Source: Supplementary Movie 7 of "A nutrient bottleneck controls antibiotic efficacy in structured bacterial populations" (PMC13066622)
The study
The authors immobilise stationary-phase Escherichia coli in transparent hydrogel matrices and use confocal microscopy to test how nutrient and antibiotic diffusing in from one side affect the cells.

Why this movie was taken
It tests a lower fosfomycin dose (64 µg/mL, against 256 to 2048 µg/mL in the earlier movies; the typical inhibitory level for these cells is about 7 µg/mL) with 2.2 mM glucose. Cells start at 10^8 CFU/mL. Three biological replicates are stacked as three rows. The dark area at left is the cell-free reservoir that supplies fosfomycin and glucose; the cell-containing gel is to its right. Green is GFP, made constitutively by the cells (live cells with intact membranes); magenta is propidium iodide, a dead-cell indicator. The matching figure uses maximum projections of slices 100 µm apart through 3.5 mm depth; the movie is probably made the same way. Dim vertical stripes are image-stitching artefacts. The printed clock runs from 00:40 to 24:00 h, about 40 min per frame. Scale bar 1 mm.

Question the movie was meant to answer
How do the live-cell and dead-cell signals change over space and time at this antibiotic dose?

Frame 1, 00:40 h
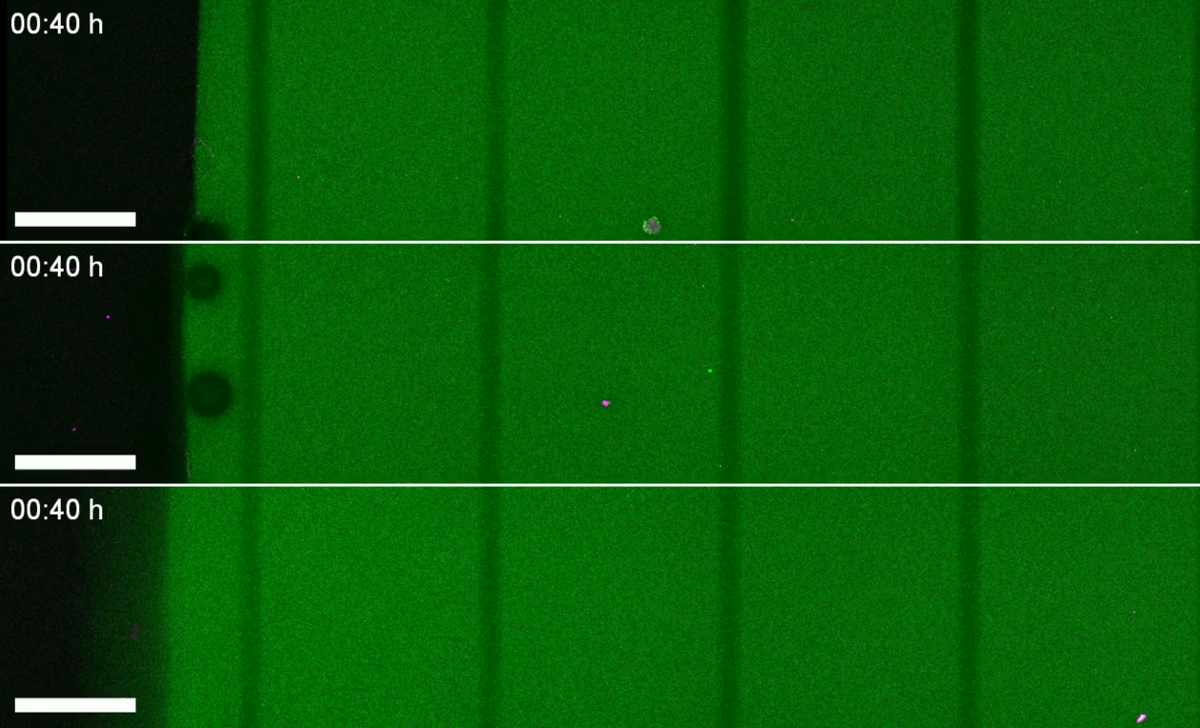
The bacteria here are stationary-phase E. coli, starved and held in place in a gel, so each cell's fate depends on what diffuses to it from the cell-free reservoir. Glucose should let them resume growth and wall synthesis. Fosfomycin, known to enter through the sugar-phosphate transporters GlpT and UhpT, blocks MurA, the first committed step of peptidoglycan synthesis. It therefore kills mainly cells that are building wall: growing cells weaken and lyse, while dormant ones largely tolerate it. Cells near the reservoir meet both molecules first, and by consuming glucose they could starve those deeper in. The experiment asks where waking cells die at a dose about nine times the typical inhibitory level, and whether any survive or regrow.

At 00:40 the population is intact and essentially unresponsive. Constitutive GFP fills the gel almost evenly in all three replicates, as a fine haze of dispersed cells without obvious colonies, and propidium iodide marks only a few isolated specks, probably debris or clumps. GFP is slightly stronger toward the reservoir, but one frame cannot tell early reactivation from uneven illumination or loading. Small molecules have probably already diffused a millimetre or two inward, so the lack of a death band suggests exposure alone does not kill immediately.

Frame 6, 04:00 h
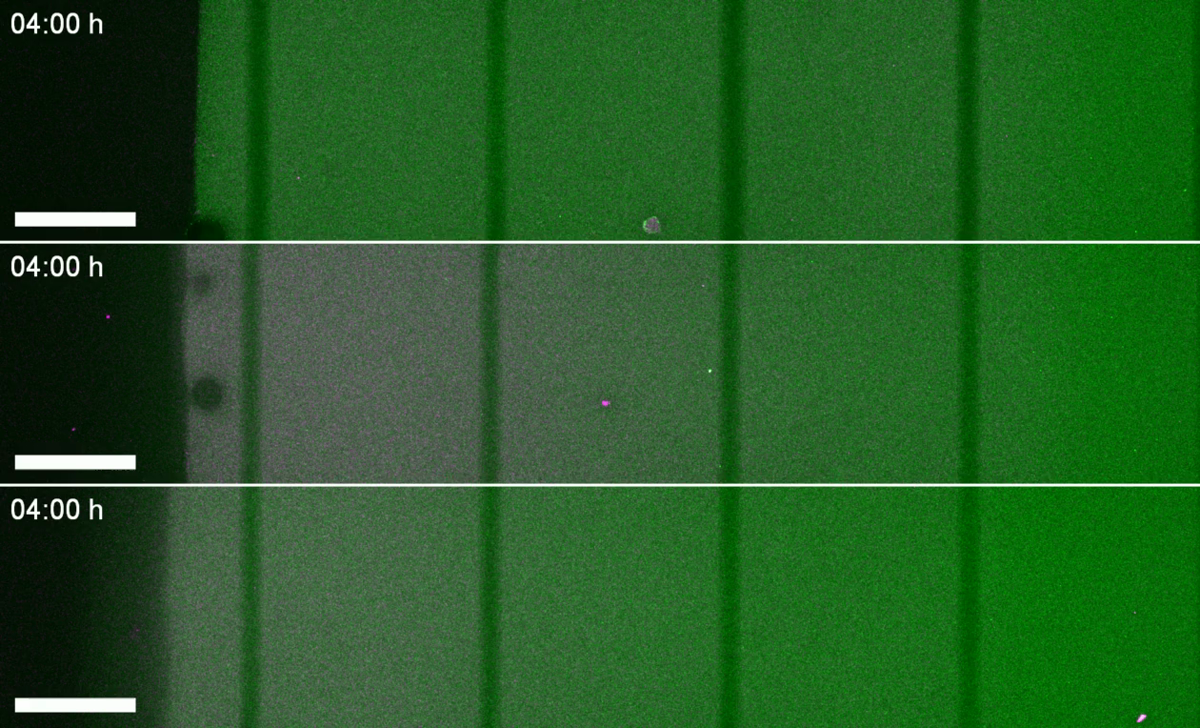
The resting phase has ended and the cells are now dying, starting nearest the reservoir. After more than an hour without change, propidium iodide appears faintly in the first millimetres around 02:00, most clearly in the middle replicate. It then spreads inward, and by 04:00 reaches roughly 6–7 mm in all three. Such a lag fits cells that must first take up glucose and resume wall synthesis before fosfomycin can weaken them. The authors' glucose-free movie supports this: even 2048 µg/mL fosfomycin stains almost no cells in 24 hours. The fast, graded advance is about what small-molecule diffusion would give.

Killing is still partial: GFP persists where propidium iodide rises, so intact and permeable cells probably coexist. The middle replicate is furthest along, its GFP fading beside the reservoir, while the top one shows only weak, even death. Beyond the front, cells shine roughly 5–10% brighter than at 00:40. Most of this rise comes in the first hour or two, and two of three glucose-free replicates show a similar one, so warming, GFP maturation or detector drift could explain it without glucose.

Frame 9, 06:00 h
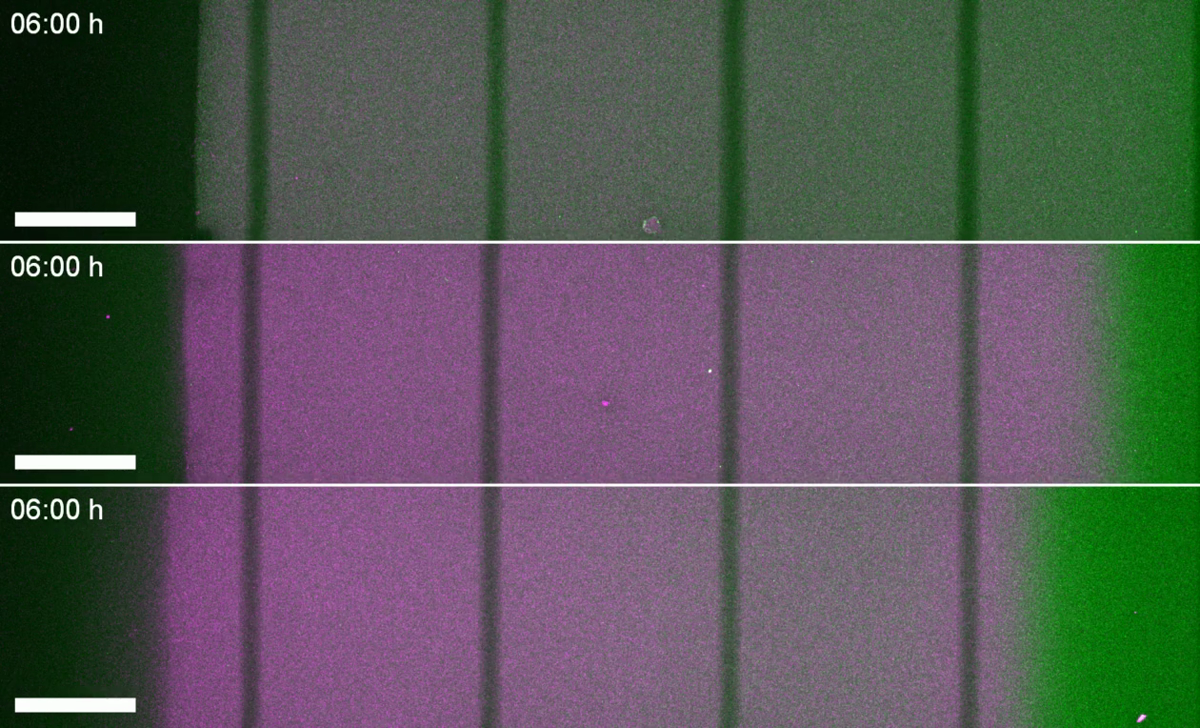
Killing has become widespread behind a front that keeps moving inward, now as a fairly sharp edge. Since 04:40 the edge has advanced about a quarter of a millimetre or slightly more every 40 minutes, slower than the early graded spread, and lies near 7.8 mm in the middle replicate and 7.4 mm in the bottom one. Behind it propidium iodide keeps rising, as expected if cells wake and rupture asynchronously.

Just ahead of the edge, cells look active rather than dormant. GFP there has climbed 20–25% above its starting level in a band that moves with the edge and fades further in. No such band forms in the authors' glucose-free movie. Probably glucose reaches these cells first and lets them enlarge or make GFP before fosfomycin breaks them, while cells behind consume most of it.

The haze behind the front is not simply survivors. GFP signal in the cell-free reservoir has risen by more than half since 04:00 beside these two replicates, and in the gel it is lowest next to the reservoir, so protein from ruptured cells is probably leaking out and diffusing away.

The top replicate stains less and forms no bright band, though its GFP-rich zone has also retreated past 8 mm. Fewer waking cells could explain both.

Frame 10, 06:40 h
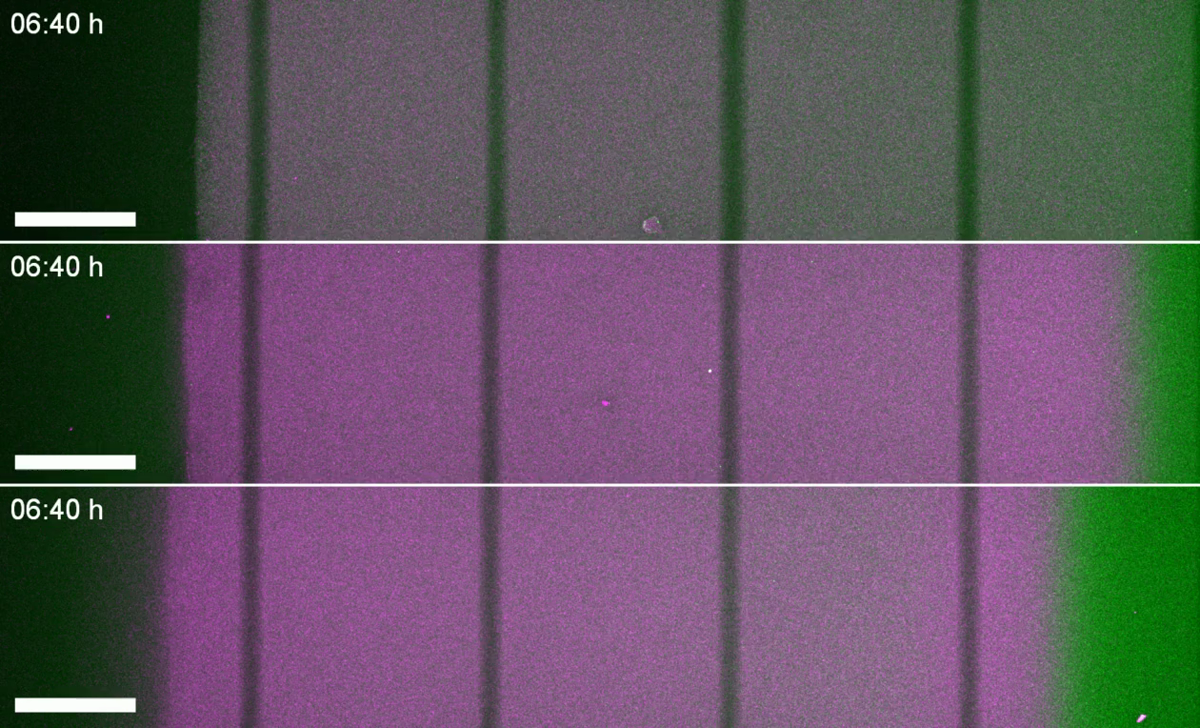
The killing front is creeping deeper while keeping a fairly sharp edge. In the middle and bottom replicates, GFP-bright cells gave up another 0.3 mm or so, putting the edge near 8.1 and 7.7 mm. The GFP-rich band just ahead moves with it and is still brightening, now about 25% above its starting level, so cells probably become active shortly before they die. Diffusion alone should blur such an edge, so this fits a front that partly makes itself: dead cells probably stop taking up glucose, letting it reach and wake the next layer, which fosfomycin then kills. Slowly rising fosfomycin at the edge could also contribute.

The largest rise in propidium iodide is around and just behind the edge, where GFP also falls, so cells there are losing membrane integrity, and probably GFP, rapidly. Cells nearer the reservoir stain slightly less, most clearly in the middle replicate, so longer exposure has not meant more stain; perhaps cells at the edge grew more before being hit. The GFP left behind the edge may partly be leaked protein.

The top replicate's staining rises throughout, most in its deepest millimetres, while staining beside the middle replicate's reservoir has already levelled off.

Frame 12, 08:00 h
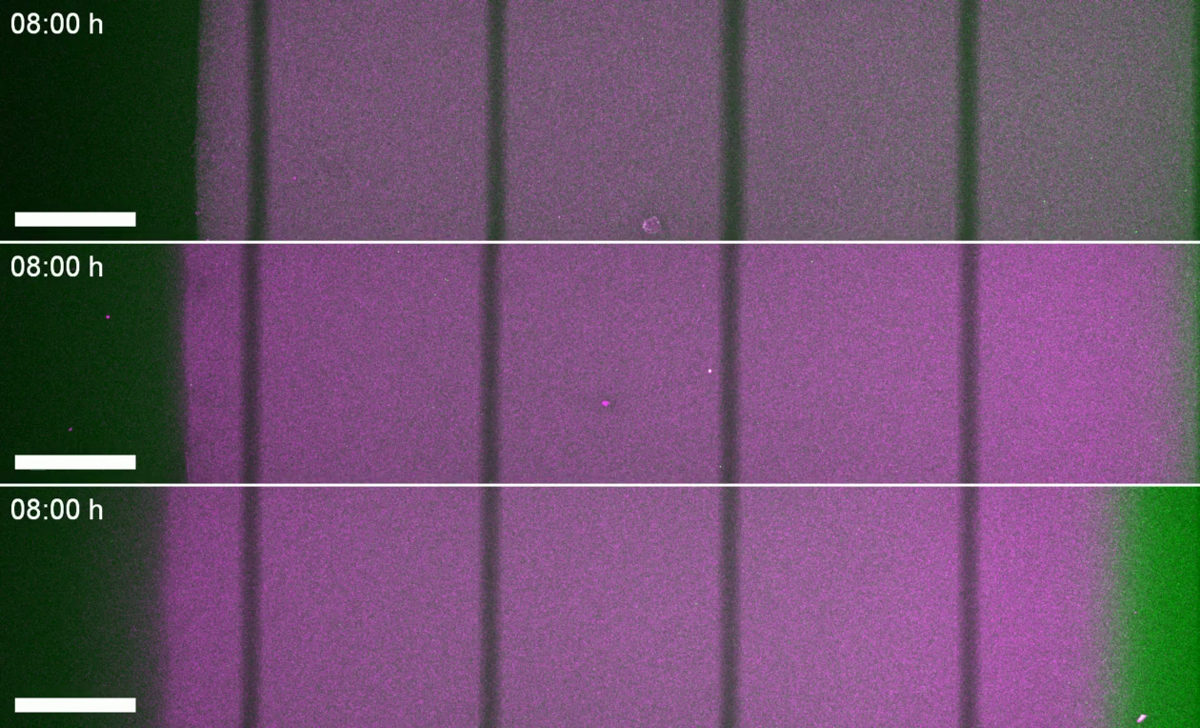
The killing front keeps travelling at a steady pace, turning bright, intact cells into permeable ones layer by layer. In the middle and bottom replicates it gains about 0.25 mm every 40 minutes, as before, reaching roughly 8.5 and 8.2 mm; almost no GFP-bright cells remain in view in the middle one. A steady pace and a still narrow edge support a front renewed by its own cells, with glucose released from dead layers probably waking the next. In the authors' movie at ten times the cell density, the same dose and glucose have killed only to about 1 mm or less by 08:00, as expected if cells themselves hold the front back. Slow accumulation of fosfomycin is not excluded, as neither molecule is imaged.

Propidium iodide remains strongest just behind the edge, in the most recently killed cells. In the bottom replicate it also rises in the zone nearer the reservoir that still had GFP at 06:40, so cells there were at least partly just slower to die. The top replicate stains more throughout, with the largest gain deep in the gel, and its last GFP-rich cells at the far edge fade, so a broader wave of killing is moving inward there too.

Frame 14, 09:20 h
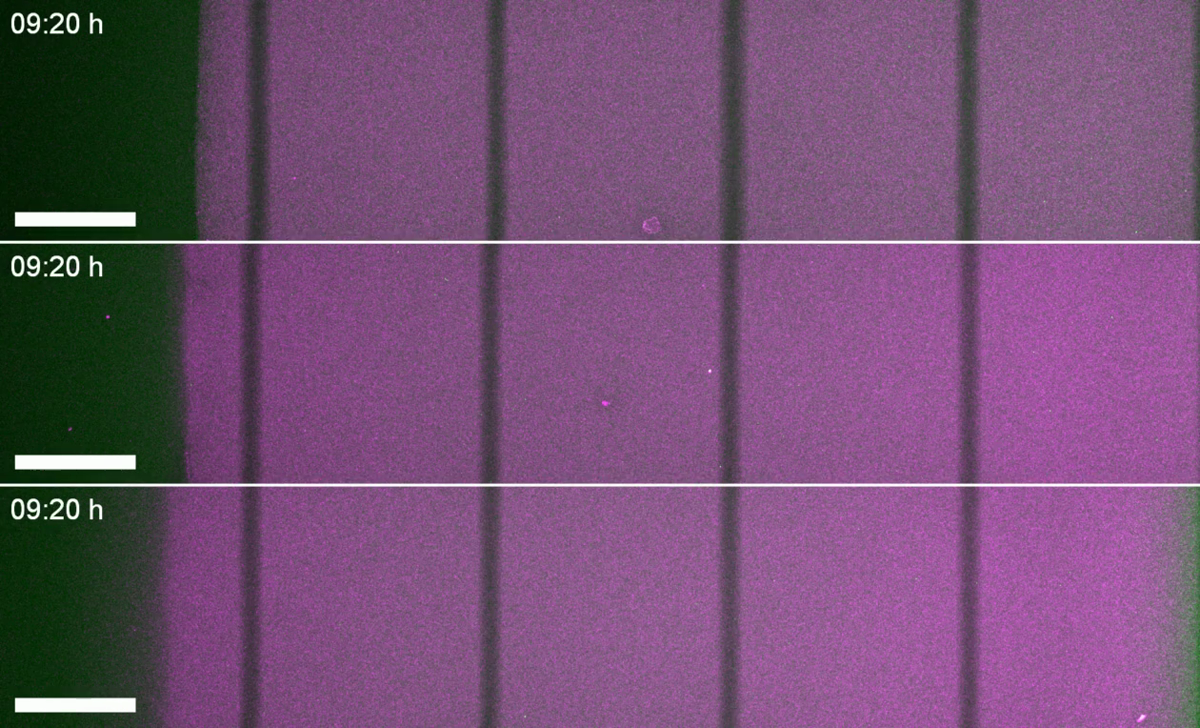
The killing front completes its sweep of the visible gel, still without slowing. In the bottom replicate it passes about 8.5 mm by 08:40, leaving only a thin, dimming rim of GFP-rich cells at the far edge by 09:20. In the middle replicate the last such cells are lost from view, and strong propidium iodide now reaches the far edge of the field. A front driven only by diffusion from the reservoir should slow with depth, so the steady pace mildly favours renewal by glucose passing through dead layers, though the distance is short and deeper cells cannot be seen.

The top replicate takes a different course: its cells become permeable across the whole gel without a sharp edge, and its GFP-rich rim disappears. By 09:20 its staining is slightly stronger deep in the gel than beside the reservoir and approaches the level of the other two. This probably reflects slower, less synchronised waking and death.

Nearer the reservoir in the other two, staining has levelled off and begun to dim slightly. The GFP that remains is weakest beside the reservoir, whose own signal has about tripled since 00:40, so much of it is probably protein leaked from dead cells; a few survivors could be hidden in it.

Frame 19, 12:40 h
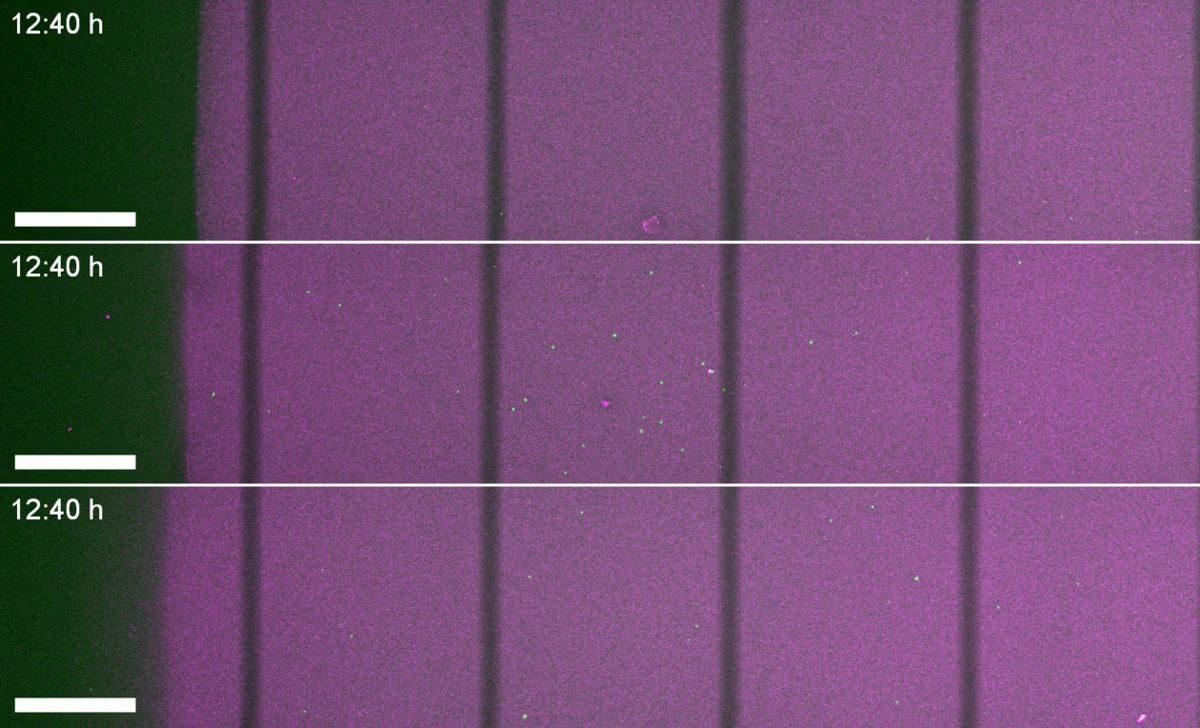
A few survivors are now growing into colonies inside a gel of mostly dead cells. From about 10:40, faint GFP points appear in the middle replicate, then in the bottom one. They stay in place and brighten through 12:40, as expected for single cells dividing into clonal microcolonies. The middle replicate has a couple of dozen, many clustered 2.5–4.5 mm inside the gel; the bottom has somewhat fewer, scattered, and the top only a few faint ones.

The imaged volume probably holds millions of cells, so such rarity fits pre-existing resistant mutants. In E. coli, loss of GlpT or UhpT uptake is a common route to fosfomycin resistance [PMC7607045]. A tolerant or less susceptible minority could also regrow; in some E. coli knockdown strains, cells resume growth after an initial phase of fosfomycin killing [PMC12993851]. Glucose spared by dead neighbours, or nutrients they release, probably feeds the growth.

Meanwhile the bottom replicate's last GFP-rich rim disappears by 10:00. Propidium iodide dims by about 5% in the middle and bottom replicates, perhaps through DNA breakdown or bleaching, yet stays strongest deep in the gel. In the top replicate it keeps rising in the deep gel, so the slow death there finishes last.

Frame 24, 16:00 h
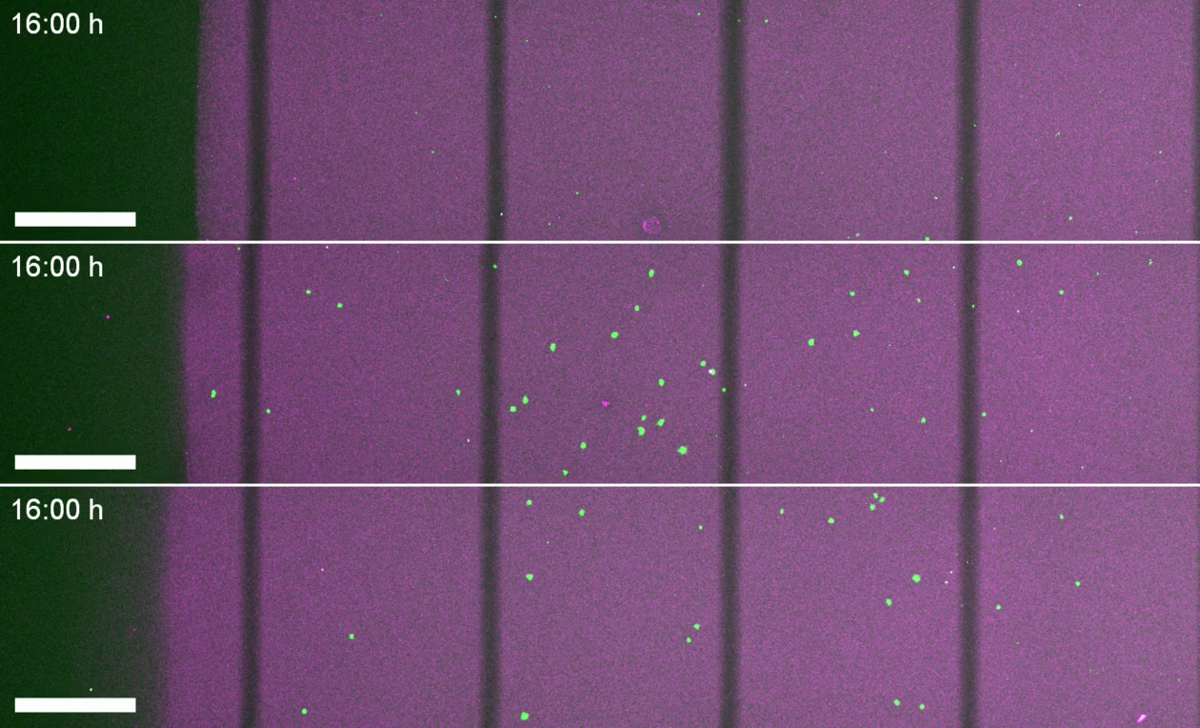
The survivors keep multiplying under the drug, and their colonies are now the main living structures in a gel of mostly dead cells. Nearly every point visible at 12:40 has stayed in place and become brighter, with the larger ones roughly doubling in width or more. They remain compact, as expected for daughter cells confined by gel. Most show little propidium iodide; a few points carry both signals and may include dead cells.

In the middle replicate, a colony grows about 0.25 mm inside the gel, where fosfomycin should stay close to the reservoir level. This favours resistance over regrowth in drug-poor pockets, though tolerance or drug loss is not excluded without retesting the cells.

Fainter colonies keep appearing, especially in the top replicate, where most emerge after 14:40 and stay small. Staggered waking or slower growth could explain this, perhaps with less food from dead neighbours. Around them, propidium iodide fades slightly without new GFP haze, so the bulk population is not recovering.

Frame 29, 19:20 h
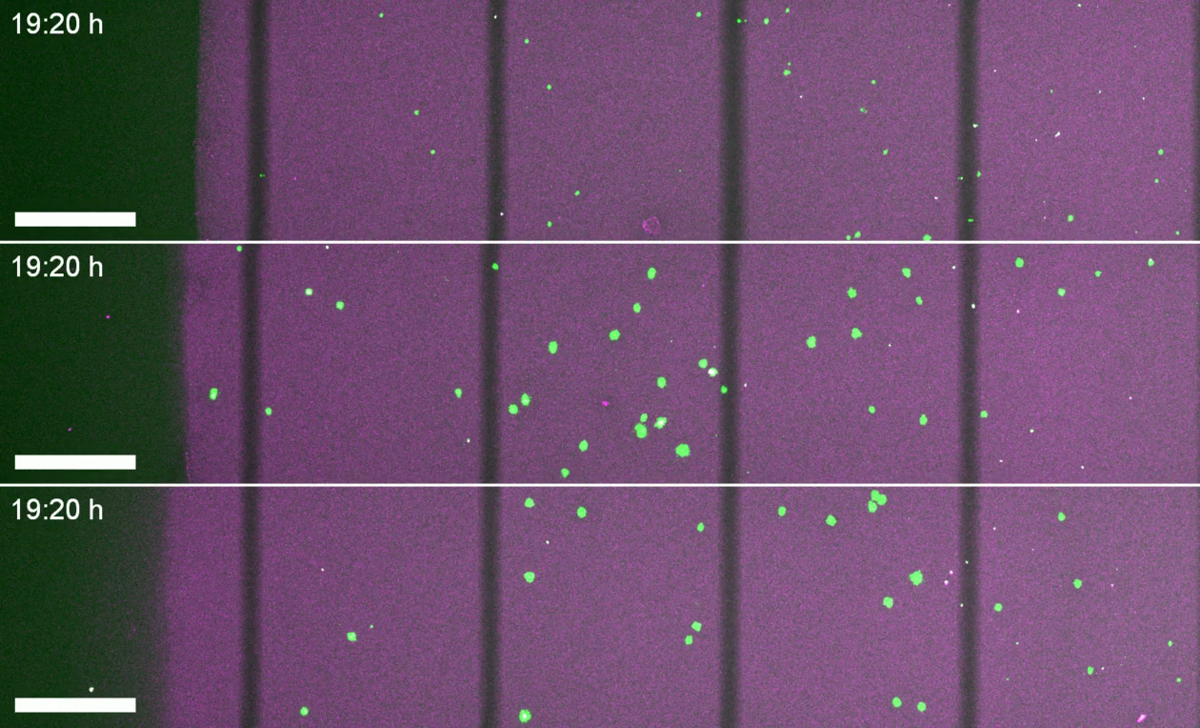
The resistant or tolerant survivors keep growing under the drug, but death now appears inside some of their colonies. In the middle and bottom replicates, most colonies widen steadily and stay compact, many approaching 0.1 mm across; if they are roughly spherical, that is about two more doublings in over three hours. At roughly 1.7 hours each this is slower than before 16:00, but not slower than the maximal growth rate the authors use for these cells (0.32 per hour), so these clones do not look strongly inhibited. The middle replicate's colony closest to the reservoir also enlarges, again favouring resistance over shelter from the drug.

At least two middle-replicate colonies with little propidium iodide at 16:00 clearly gain it by 18:40, while their GFP persists. A colony only about 0.3 mm from one of them grows on with little stain; incomplete resistance is one guess, and starvation within a dense colony another. In each replicate, about nine or ten other points stay small, mostly under 0.06 mm, and stain heavily. They are probably clones that began to grow and then failed, though some could be debris.

The top replicate's colonies become numerous and brighter but remain smaller. They grow at least as fast as the others do now, so they started later. The surrounding dead population shows no recovery.

